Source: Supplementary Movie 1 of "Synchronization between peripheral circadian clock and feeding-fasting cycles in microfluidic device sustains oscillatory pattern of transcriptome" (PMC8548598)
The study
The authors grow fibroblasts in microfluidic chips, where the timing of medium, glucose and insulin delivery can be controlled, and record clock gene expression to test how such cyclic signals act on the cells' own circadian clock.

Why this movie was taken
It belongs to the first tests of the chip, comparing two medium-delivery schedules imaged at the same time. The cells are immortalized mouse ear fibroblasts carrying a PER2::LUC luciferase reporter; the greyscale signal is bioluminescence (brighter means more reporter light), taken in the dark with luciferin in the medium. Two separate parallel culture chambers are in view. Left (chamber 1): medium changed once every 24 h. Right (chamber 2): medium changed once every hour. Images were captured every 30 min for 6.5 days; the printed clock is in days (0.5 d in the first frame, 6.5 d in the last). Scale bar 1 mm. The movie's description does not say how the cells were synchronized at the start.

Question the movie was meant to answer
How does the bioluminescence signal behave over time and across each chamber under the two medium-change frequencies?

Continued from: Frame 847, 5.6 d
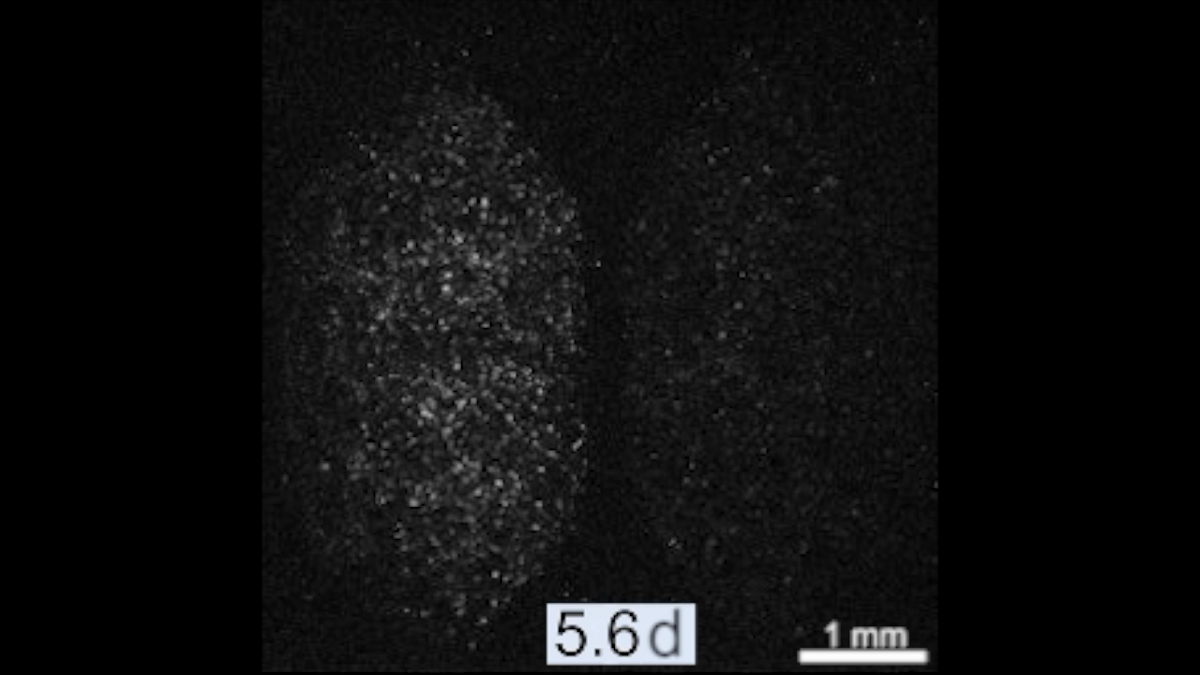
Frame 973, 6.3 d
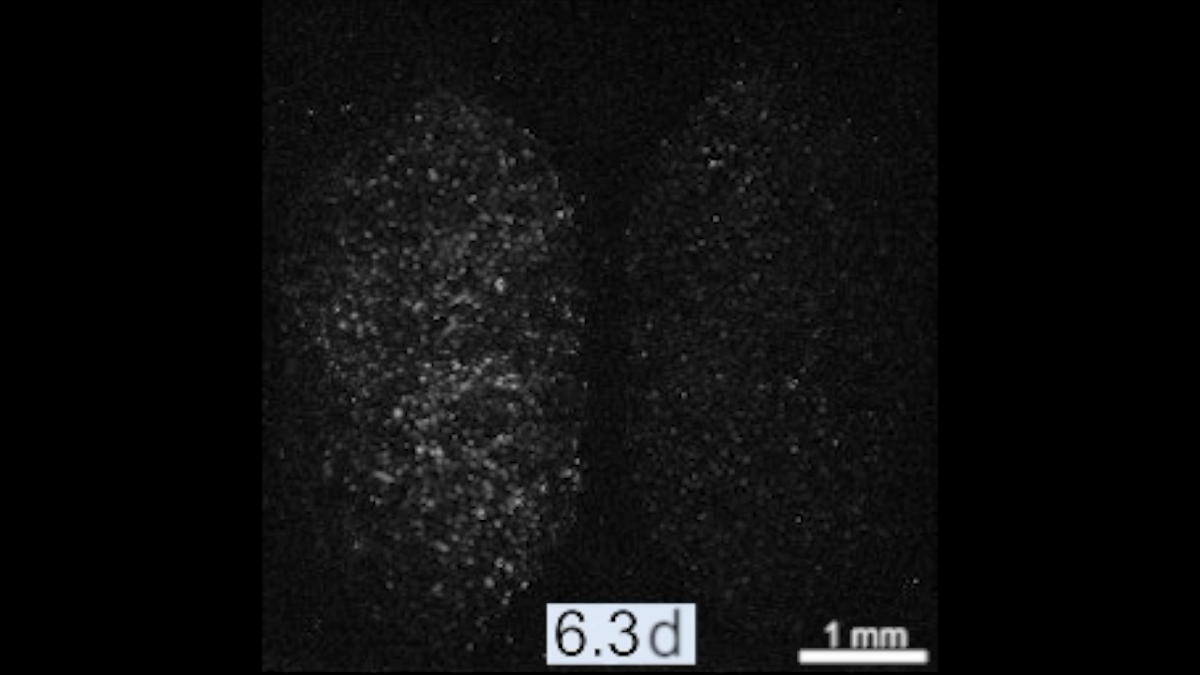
The two fibroblast populations each complete another PER2 peak, still out of step by five to six hours. The once-a-day cells hold a broad maximum near 5.7 d, fade only slightly to a low around 6.1 to 6.2 d, and show a slight regain centrally by 6.3 d. The hourly-fed cells refill from trough, peak near 5.9 to 6.0 d, then sink toward background. That is their sixth roughly daily peak without a daily feeding cue, so these clocks remain substantially aligned, although the peak is under a third as bright as the first.

The once-a-day lows, first near 1.5 d, have come about 22 h apart, against nearly 24 h next door. These clocks are therefore probably running faster than the medium schedule, so daily medium does not appear to be setting the population's phase.

Some outer once-a-day cells at mid-height glow again as the centre dims, so they were probably lagging, not detaching. The spot near the upper inner wall that was bright near 4.3 and 5.3 d flares again in the same place around 6.1 to 6.2 d, close to the chamber's low, so it is probably a cell or cluster nearly opposite in phase to the majority.

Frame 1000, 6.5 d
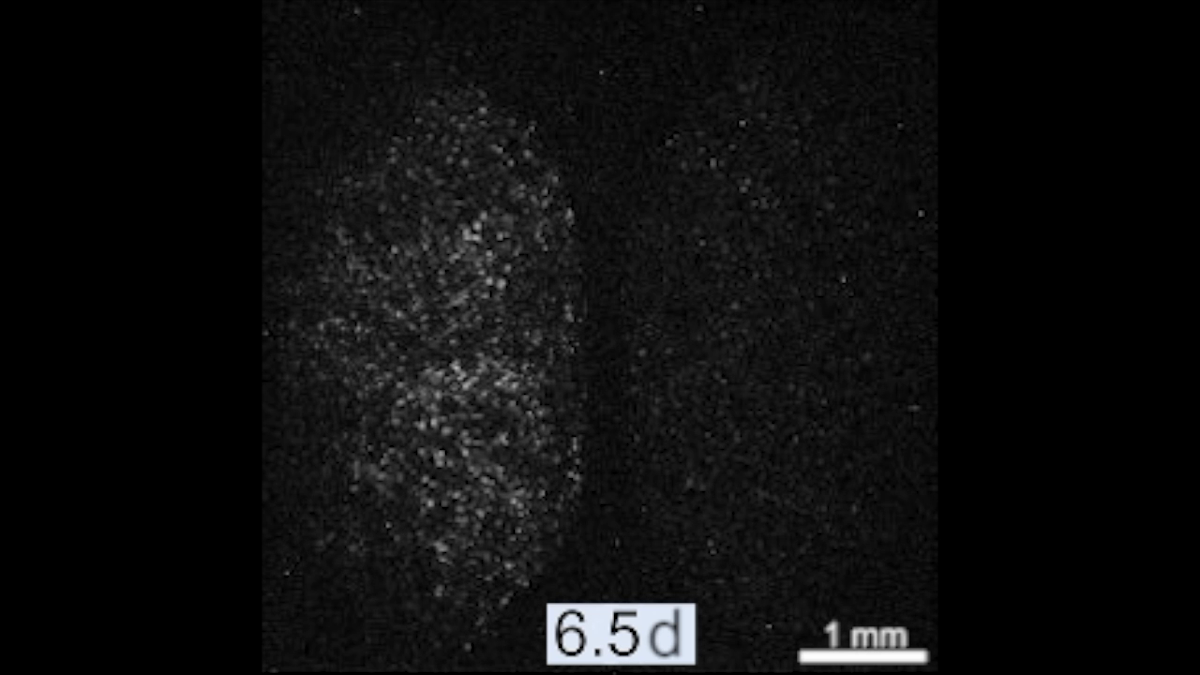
The two fibroblast populations end the recording in opposite states. The hourly-fed cells fall gradually to a PER2 trough, with only a few faint points left by 6.5 d. Their lows, from 0.5 to 6.5 d, span about six cycles in six days, so a clock period close to 24 h persists without a daily feeding cue, and most cells still share similar phase.

The once-a-day cells stay well above background and gain slightly overall, but PER2::LUC shifts among them: central upper and lower groups brighten while outer mid-height cells begin to dim. The centre also pulled away from the outer side near 5.6 d, and the contrast narrowed near 6.1 to 6.2 d, so the outer cells are probably later in phase, partly cancelling the centre's rhythm and making the chamber's swing shallow. Uneven nutrient or medium exchange could cause that lag.

No jump or wholesale rearrangement occurs in these last hours, so nothing here marks a medium-induced reset, though the renewal times are not given.

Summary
CLOCK and BMAL1 drive Per and Cry; PER and CRY then repress that transcription and are degraded, and PER2::LUC reports the loop as light. The hourly-fed fibroblasts start near a low at 0.5 d, peak together at about 1.1, 1.95, 2.95, 3.95, 5.0 and 5.9 d, and sink almost to background between peaks and at 6.5 d. Most of their clocks therefore stay aligned for six cycles without a daily feeding cue, probably after some shared initial reset.

The once-a-day cells rise and fall with them at first, doubling from 0.6 to 1.0 d and reaching a low near 1.5 d, but stay brighter at their lows. They are within about an hour of their neighbours for three cycles, lead by about two hours at 4.0 d and by five to six hours from 5.0 d. Their swing shrinks with each cycle, as peaks fall and later lows rise. Single bright spots there keep cycling in place at different phases, so local clocks run on while the population rhythm fades. In other work, damping of fibroblast populations after a medium change likewise comes from undamped cells drifting apart (PMC3315561).

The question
Hourly-fed cells show a nearly uniform rhythm close to 24 h: they are dim throughout at 0.5 d, evenly lit near 1.1 d, filling in together at 1.8 and 3.8 d, and dark throughout at 6.5 d. Once-a-day cells show a shallower, patchier rhythm that drifts earlier and differs between regions, seen at 5.6, 6.3 and 6.5 d. Among patches about 60 µm wide, phase agreement (1 is perfect) falls from about 0.6 to 0.2 with daily medium, and from 0.9 to 0.6 with hourly medium. The movie answers the descriptive question clearly, but only partly explains it. Daily medium did not hold this population in phase, yet with one chamber per schedule, unknown synchronization and unmarked renewals, the movie cannot show that frequency causes the difference.

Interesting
First, outer once-a-day cells at mid-height lag central ones from the first cycle (peaks near 1.2 and 1.05 d), and the lag grows to about eight hours by the fifth. Local medium, oxygen or crowding could alter phase and period there. I am fairly confident of the lag, not of its cause. Regional phase maps, with flow direction or density varied, would test it.

Second, once-a-day lows move from about 1.5 to 6.1 d in five cycles, a period near 22 h despite a 24 h schedule, against nearly 24 h next door. The cells may be free-running, or regional mixing may distort the average. Confidence is moderate; single-cell period fits and shifted renewal times would discriminate.

Third, each hourly-fed peak is weaker than the one before, the last being about 30% of the first, yet troughs remain near background. Phase agreement declines there, but loss of synchrony alone should raise troughs, so reporter output or cell number may also have fallen. Confidence is low because the dark floor limits measurement. Cell counts, a constitutive luciferase and single-cell amplitudes would separate these.

